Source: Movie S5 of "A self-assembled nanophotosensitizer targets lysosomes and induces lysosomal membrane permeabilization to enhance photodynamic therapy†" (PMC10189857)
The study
The authors make nanoparticles from cholesterol-linked boron-dipyrromethene photosensitizers, which generate reactive oxygen species under red light (660 nm). They compare BDQ-NP, made from the positively charged, amphiphilic BDQ, with BDS-NP, made from the hydrophobic BDS, in cultured mouse cancer cells and in mouse tumours.

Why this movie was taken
It is one of a pair of live confocal movies of CT26 mouse colon cancer cells given BDQ-NP or BDS-NP and irradiated with light. No label says which treatment this file shows; BDQ-NP is most likely. Single panel: green is taken to be the lysosome signal (the dye is not named for this movie), over a grey image that appears to be transmitted light. The printed clock runs from 00:00 to 17:30, read as minutes:seconds because the paper's snapshots are given in minutes. Scale bar 10 µm.

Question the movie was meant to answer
What happens, if anything, to the lysosome signal and to the shape and integrity of the cell over time under light irradiation?

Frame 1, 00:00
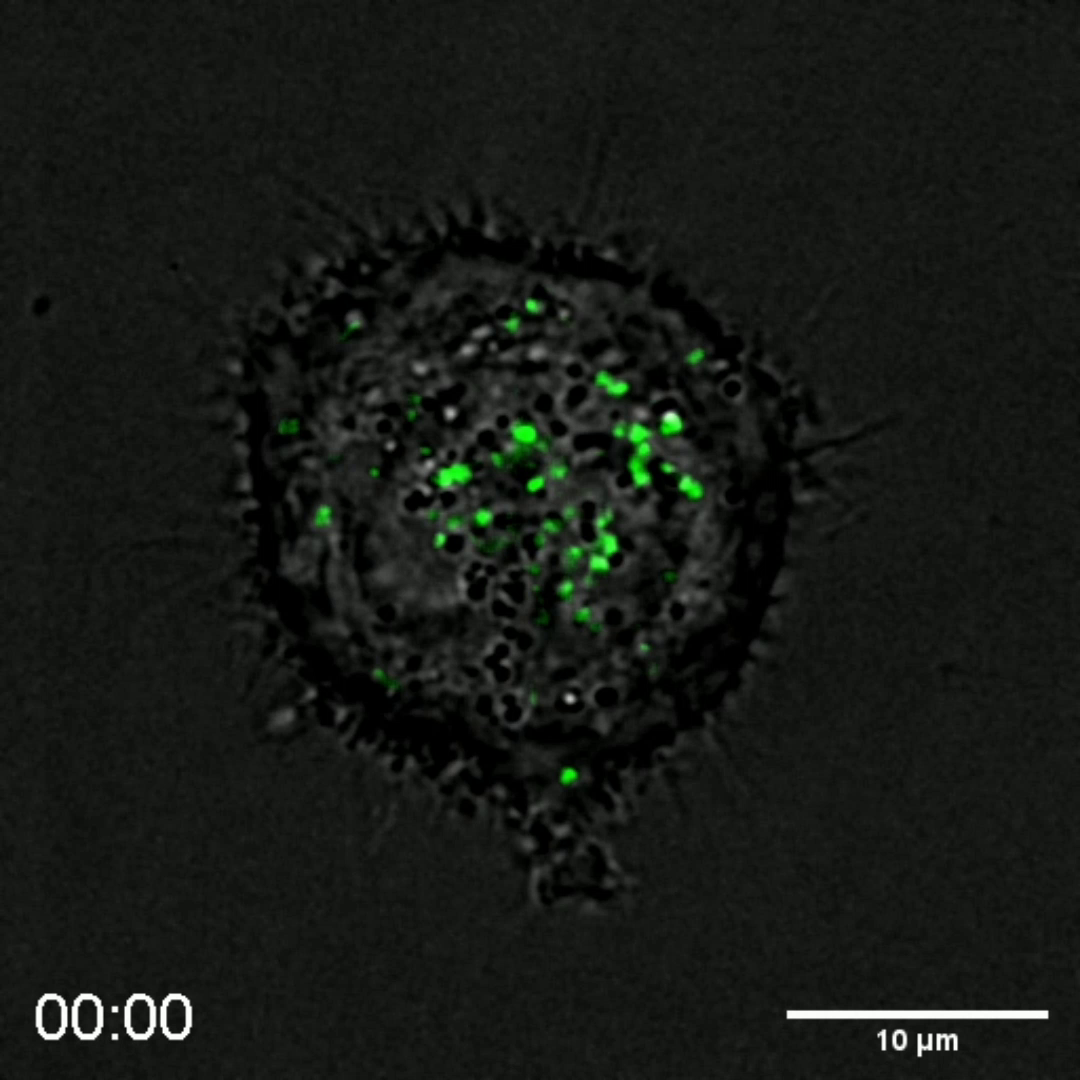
A CT26 colon carcinoma cell keeps its degradative enzymes inside lysosomes, which the proton-pumping V-ATPase holds at about pH 4.5 to 5. Material taken up by endocytosis usually ends up there, so nanoparticles carrying a photosensitizer would probably collect in these organelles, and a positively charged amphiphile such as BDQ could also bind membranes directly. Under red light the photosensitizer makes reactive oxygen species that act within a fraction of a micrometre, so the membrane nearest to it is oxidised first. The experiment asks whether lysosomes then lose their contents or acidity, and whether the plasma membrane fails too.

At the start the cell looks intact. Its lysosomes hold the marker in dozens of discrete, submicrometre to roughly 1 µm puncta, some clustered, mostly in the central cytoplasm with a few near the edge, and little marker is visible in the cytosol. If the dye is acidotropic, those compartments are still sealed and acidic. Many unlabelled round granules lie among them, probably lipid droplets or other vesicles. The roughly 20 µm cell body has a continuous margin fringed with fine filopodia or retraction fibres and one short protrusion, with no blebs, so the surface and its actin support appear sound.

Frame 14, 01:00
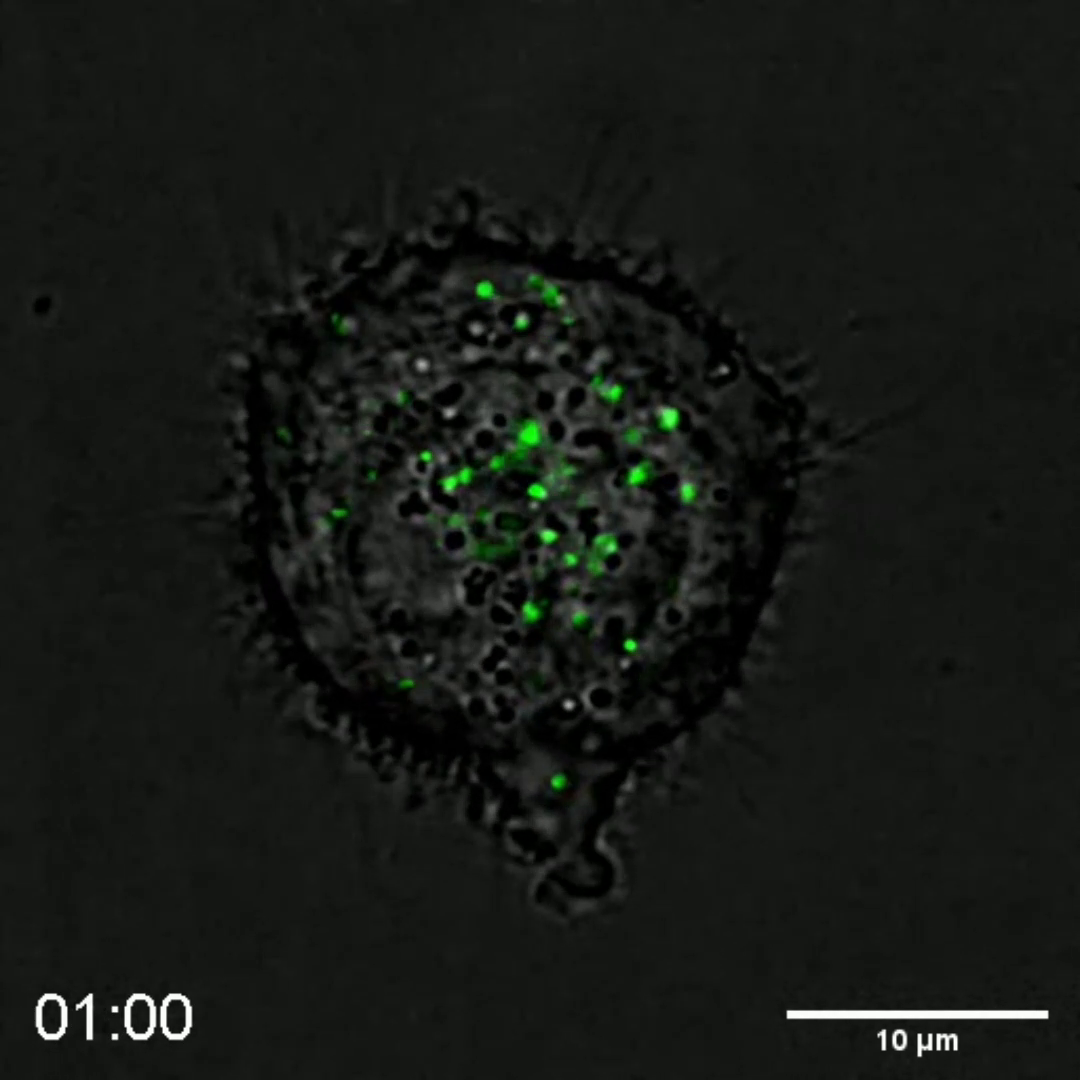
The lysosomes begin losing marker within the first minute. Most puncta are still visible, so there is no wholesale loss of contents or acidity, but their pooled signal is already about 30% lower, shared among dimmer or missing puncta. Some individual puncta shift by about a micrometre or regroup, most clearly near the upper margin, while many unlabelled granules between them hardly move. That suggests transport of single organelles, probably by microtubule motors still supplied with ATP, although some puncta may simply be crossing the focal plane. The lysosome cluster on the cell's right side has thinned and faint, hazy marker lies among the central puncta. This could be early leakage or pH loss, but focus, bleaching or small dim vesicles would look the same.

The surface is changing too: the short protrusion has gone from a ragged tip to smooth, rounded lobes, and a small looped projection stands at the top margin. These may be ruffles or the first small blebs, where membrane lifts off weakened cortical actin. The cell body keeps its size and most of its fine fibres, with no sign of rupture.

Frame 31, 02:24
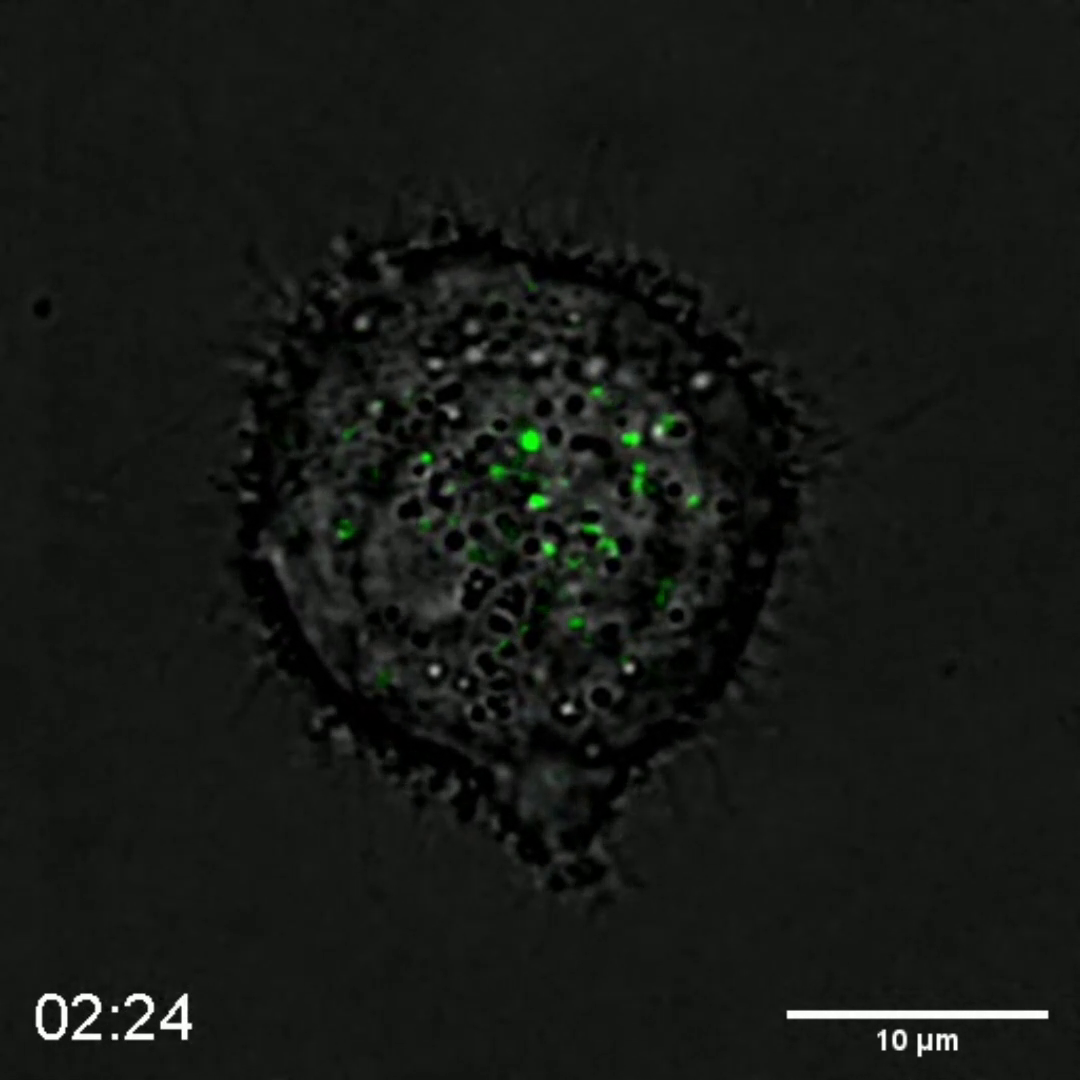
The lysosomes are now losing their marker one by one, and their pooled signal is down to about a third of its starting value. Puncta near the upper margin and in the protrusion have gone or faded to traces, and several on the right side have dimmed gradually, while a few central ones remain bright. Such uneven loss is hard to explain by uniform bleaching, and in the companion movie, with the same clock, the puncta signal rises by about half over this time. Single lysosomes are probably leaking protons or contents as their membranes oxidise, although drift out of focus may add to it. On the right and lower right, bright granules remain where labelled puncta stood, so some organelles may be outlasting their signal. The cytosol does not brighten and the earlier central haze has weakened, as expected if released dye is diluted, but this does not prove leakage.

The protrusion's rounded lobes have shrunk into a compact, ragged tip, so they were more likely ruffles than early blebs. The cell body nearly keeps its size and its margin is continuous, so lysosomal signal is falling before any visible plasma-membrane failure.

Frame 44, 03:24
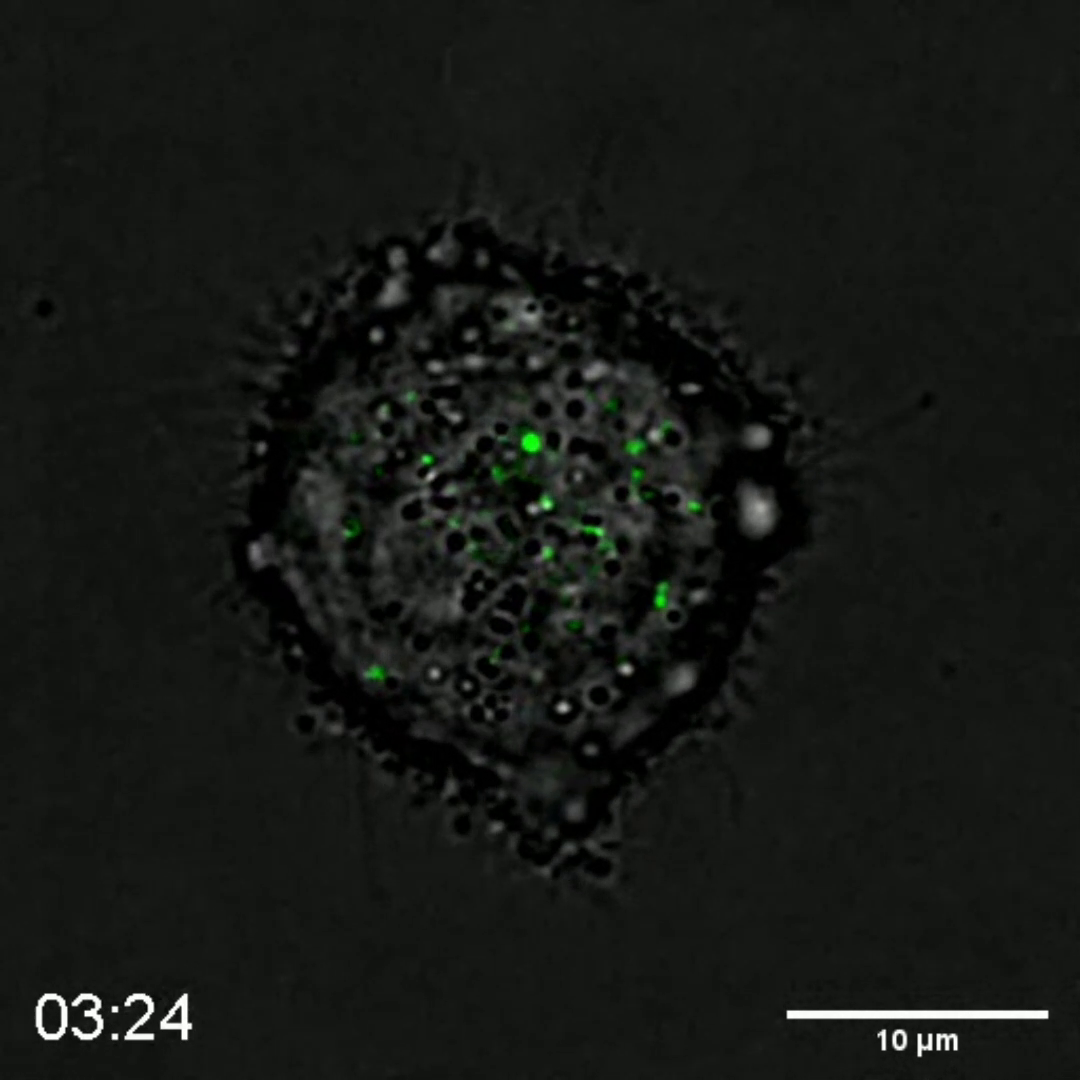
The cell surface now begins to bleb, after the first lysosomes had already dimmed. A pale bulge appears at the right margin by about 02:42, swells to roughly 2 µm by 03:06 and then largely holds its size, while smaller rounded bulges form above it, at the lower right and along the upper-left margin. Membrane has probably separated from a weakened actin cortex, with cytoplasmic pressure filling the pockets; photo-oxidised lipids, calcium entry or osmotic swelling could each contribute. The main bleb has not retracted, but the cell body keeps its size and internal texture, so there is no sign of rupture.

Lysosomal loss continues unevenly: a bright central punctum fades sharply by 02:42 while its larger neighbour persists. Two peripheral groups, at the lower left and lower right, brighten instead, most simply by shifting into focus, so signal loss is not uniform across organelles. Most puncta and granules barely change position, suggesting slower transport, perhaps from failing ATP supply or cytoskeletal damage.

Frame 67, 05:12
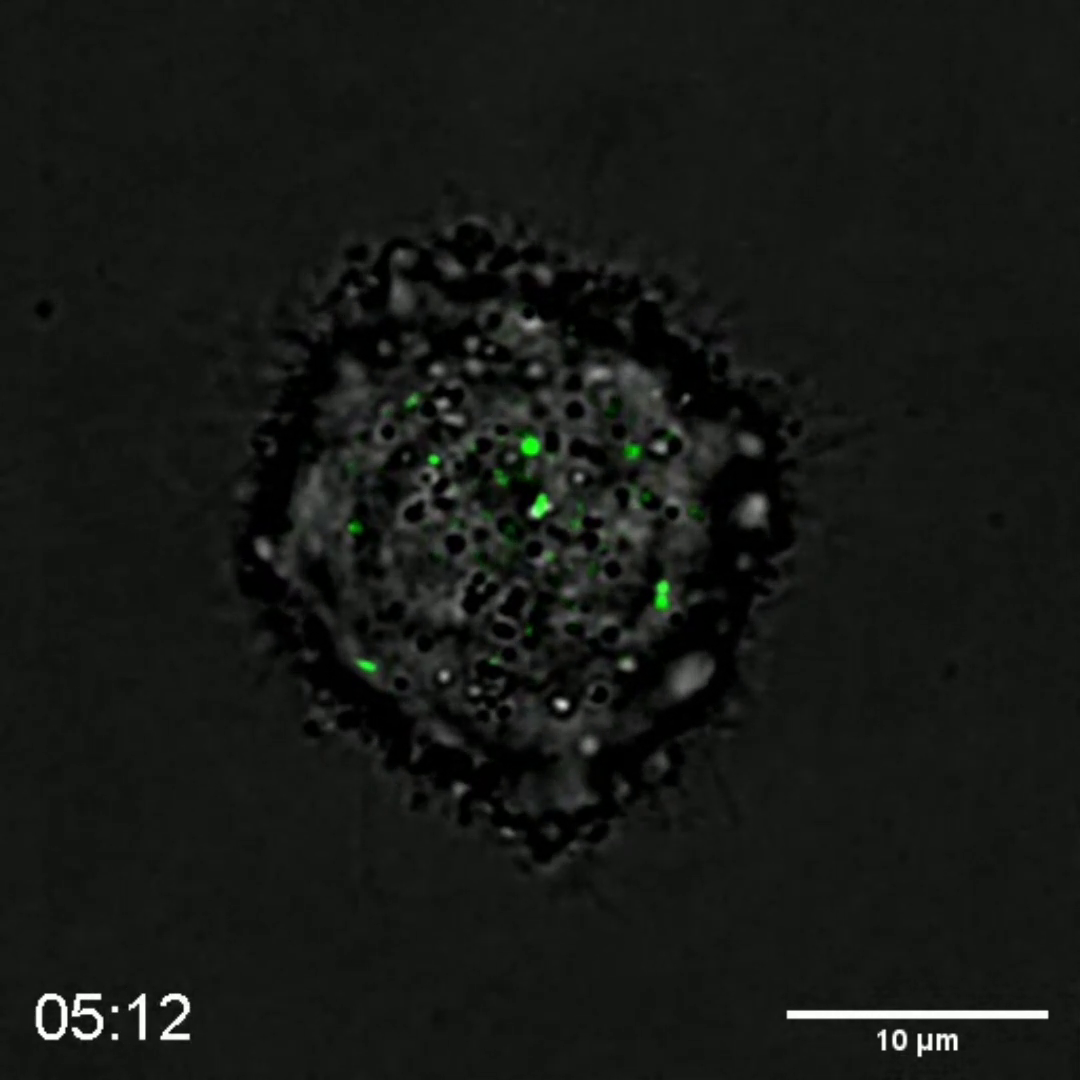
The cell is losing marker from its weaker lysosomes while a few hold or gain it, so the pooled signal stays level at about a quarter of its starting value. The elongated group right of centre fades gradually, almost gone by about 05:00, and several small puncta near it dim, probably as damaged membranes leak protons or dye. The largest central punctum stays bright. Its neighbour, which had faded to about a third by 03:06, regains its earlier brightness by about 04:15 at nearly the same place, so that loss was probably a small movement in depth and not leakage. The lower-right pair is also stronger, which argues against uniform bleaching; a focus shift is again the simplest reason, though relief of dye self-quenching is possible. Most puncta and granules stay in place, so transport remains limited.

Blebbing continues slowly. The main right bleb holds and then narrows slightly, while the lower-right bulge swells to about 2 µm, consistent with local cortical weakening. The lower protrusion shortens, the dark rim widens along the upper margin, and the cell's outline is now about a tenth smaller in area than at the start, probably because the edge is steepening as the cell begins to round up. The outline and granular interior remain intact, so rupture is not evident.

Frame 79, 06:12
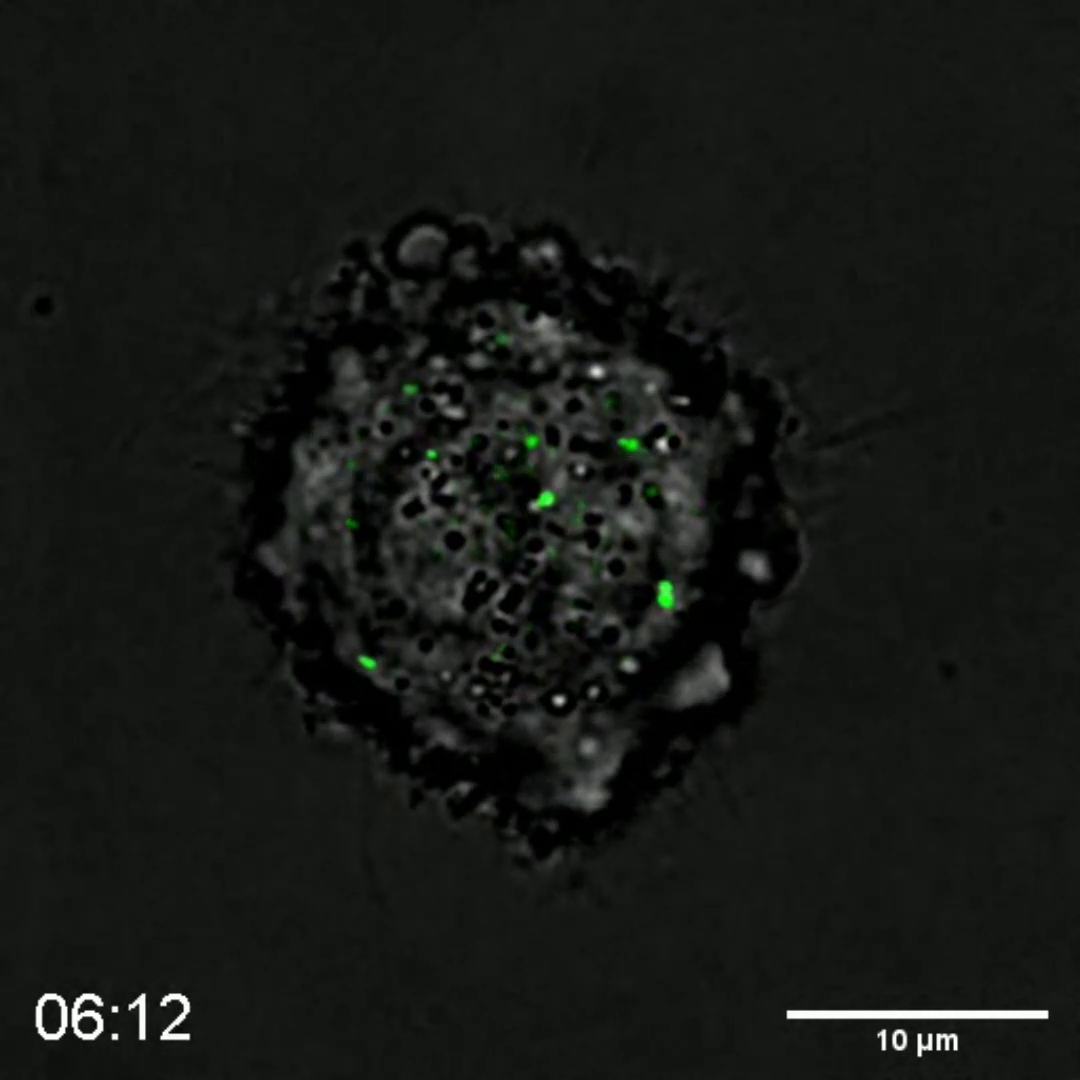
Blebbing now spreads and speeds up, so cortical weakening is no longer confined to the right and lower-right margins. Along the upper margin, small bulges become rounded blebs, the largest about 2 µm wide and expanding mostly after 05:54. On the right margin the first bleb shrinks and fades to a remnant, while a new one grows from a speck about 2 µm below it. This shows that single blebs can still retract, or hand their contents to a neighbour, although a shift out of focus is possible. By 06:12 a thin-walled dome pushes out around both, and the lower-right bulge broadens. Membrane is probably detaching from actin faster than the cortex can reassemble beneath it; osmotic swelling could add pressure. The blebs keep clear edges and the granular interior remains, so rupture is still not evident.

The largest central lysosome, which had outlasted its neighbours, starts to fade by about 05:45 and falls by half between 06:00 and 06:12. Nearby granules stay in place and fairly sharp, so delayed membrane failure or pH loss is plausible, although its neighbour's earlier recovery shows that one organelle can move in depth alone. The left punctum fades gradually, but the lower-right pair stays bright and an upper-right group brightens and elongates, so lysosomes still change individually.

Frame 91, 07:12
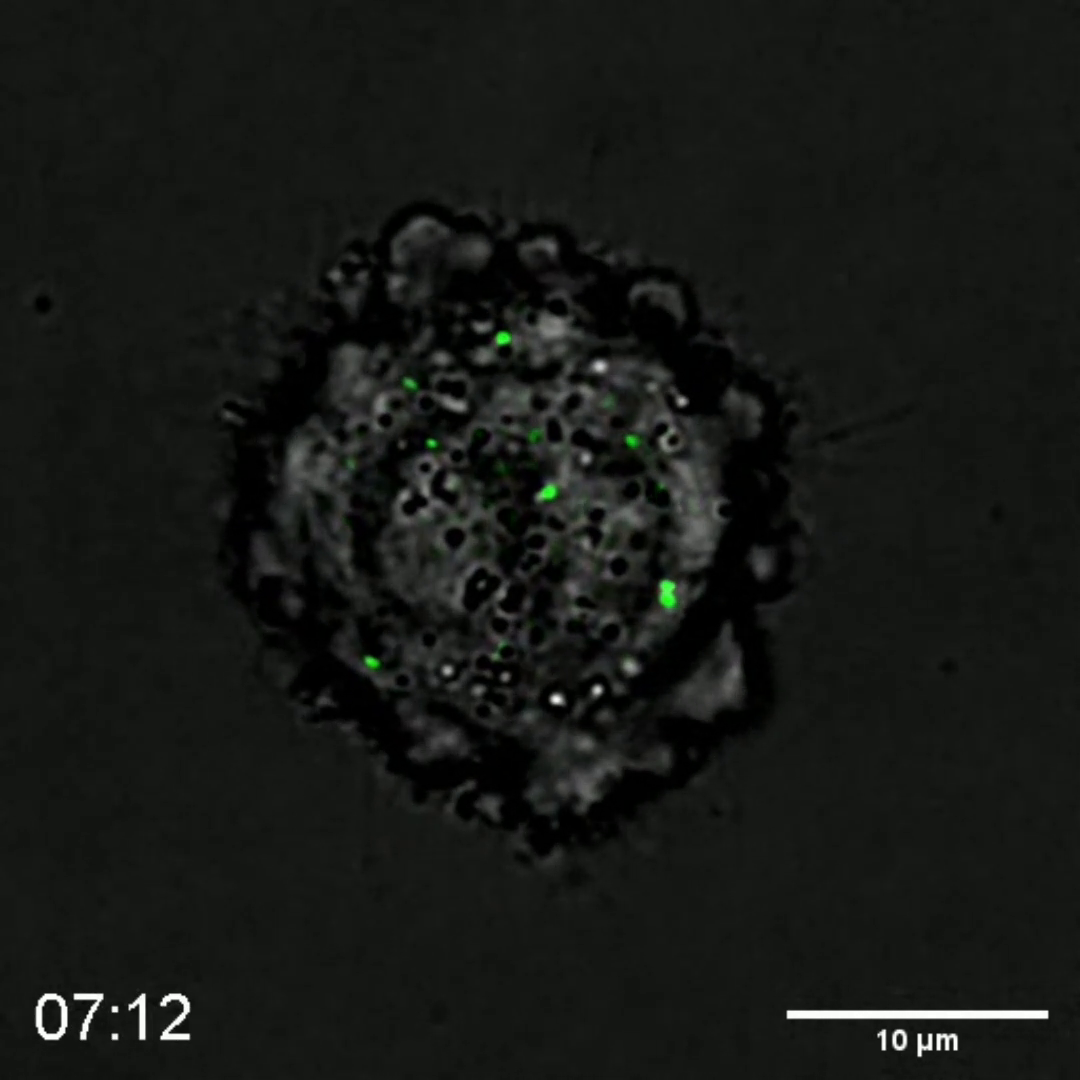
The cell is now blebbing around most of its upper margin, and the larger blebs there do not retract. A new bleb appears at the upper right by about 06:48 and swells to roughly 2 to 2.5 µm by 07:12. The older blebs at the top broaden into a lobed dome, perhaps by merging, and the lower-right bulge keeps expanding. In healthy cells the rebuilt cortex pulls a bleb back over about 1 to 2 minutes [PMC4632591], so this persistence suggests that cortical repair is failing, probably through ATP loss or actin damage, or that swelling outpaces it. The right margin behaves differently: its thin-walled dome shrinks after about 07:00 and the bleb inside it dims, so local retraction, a passage of fluid elsewhere or a move out of focus is possible. The upper blebs are pale and nearly free of granules, and their sharp rims argue against rupture.

Lysosomal loss slows overall. The formerly largest central lysosome continues to fade, to about a seventh of its 05:12 signal, without recovering, which fits delayed failure of that organelle. The upper-right group shrinks by 07:12, but its lower central neighbour and the lower-left and lower-right survivors largely hold. One near the top brightens abruptly between 07:00 and 07:12, perhaps by entering focus as the nearby surface deforms. Interior granules barely move, so transport still looks limited.

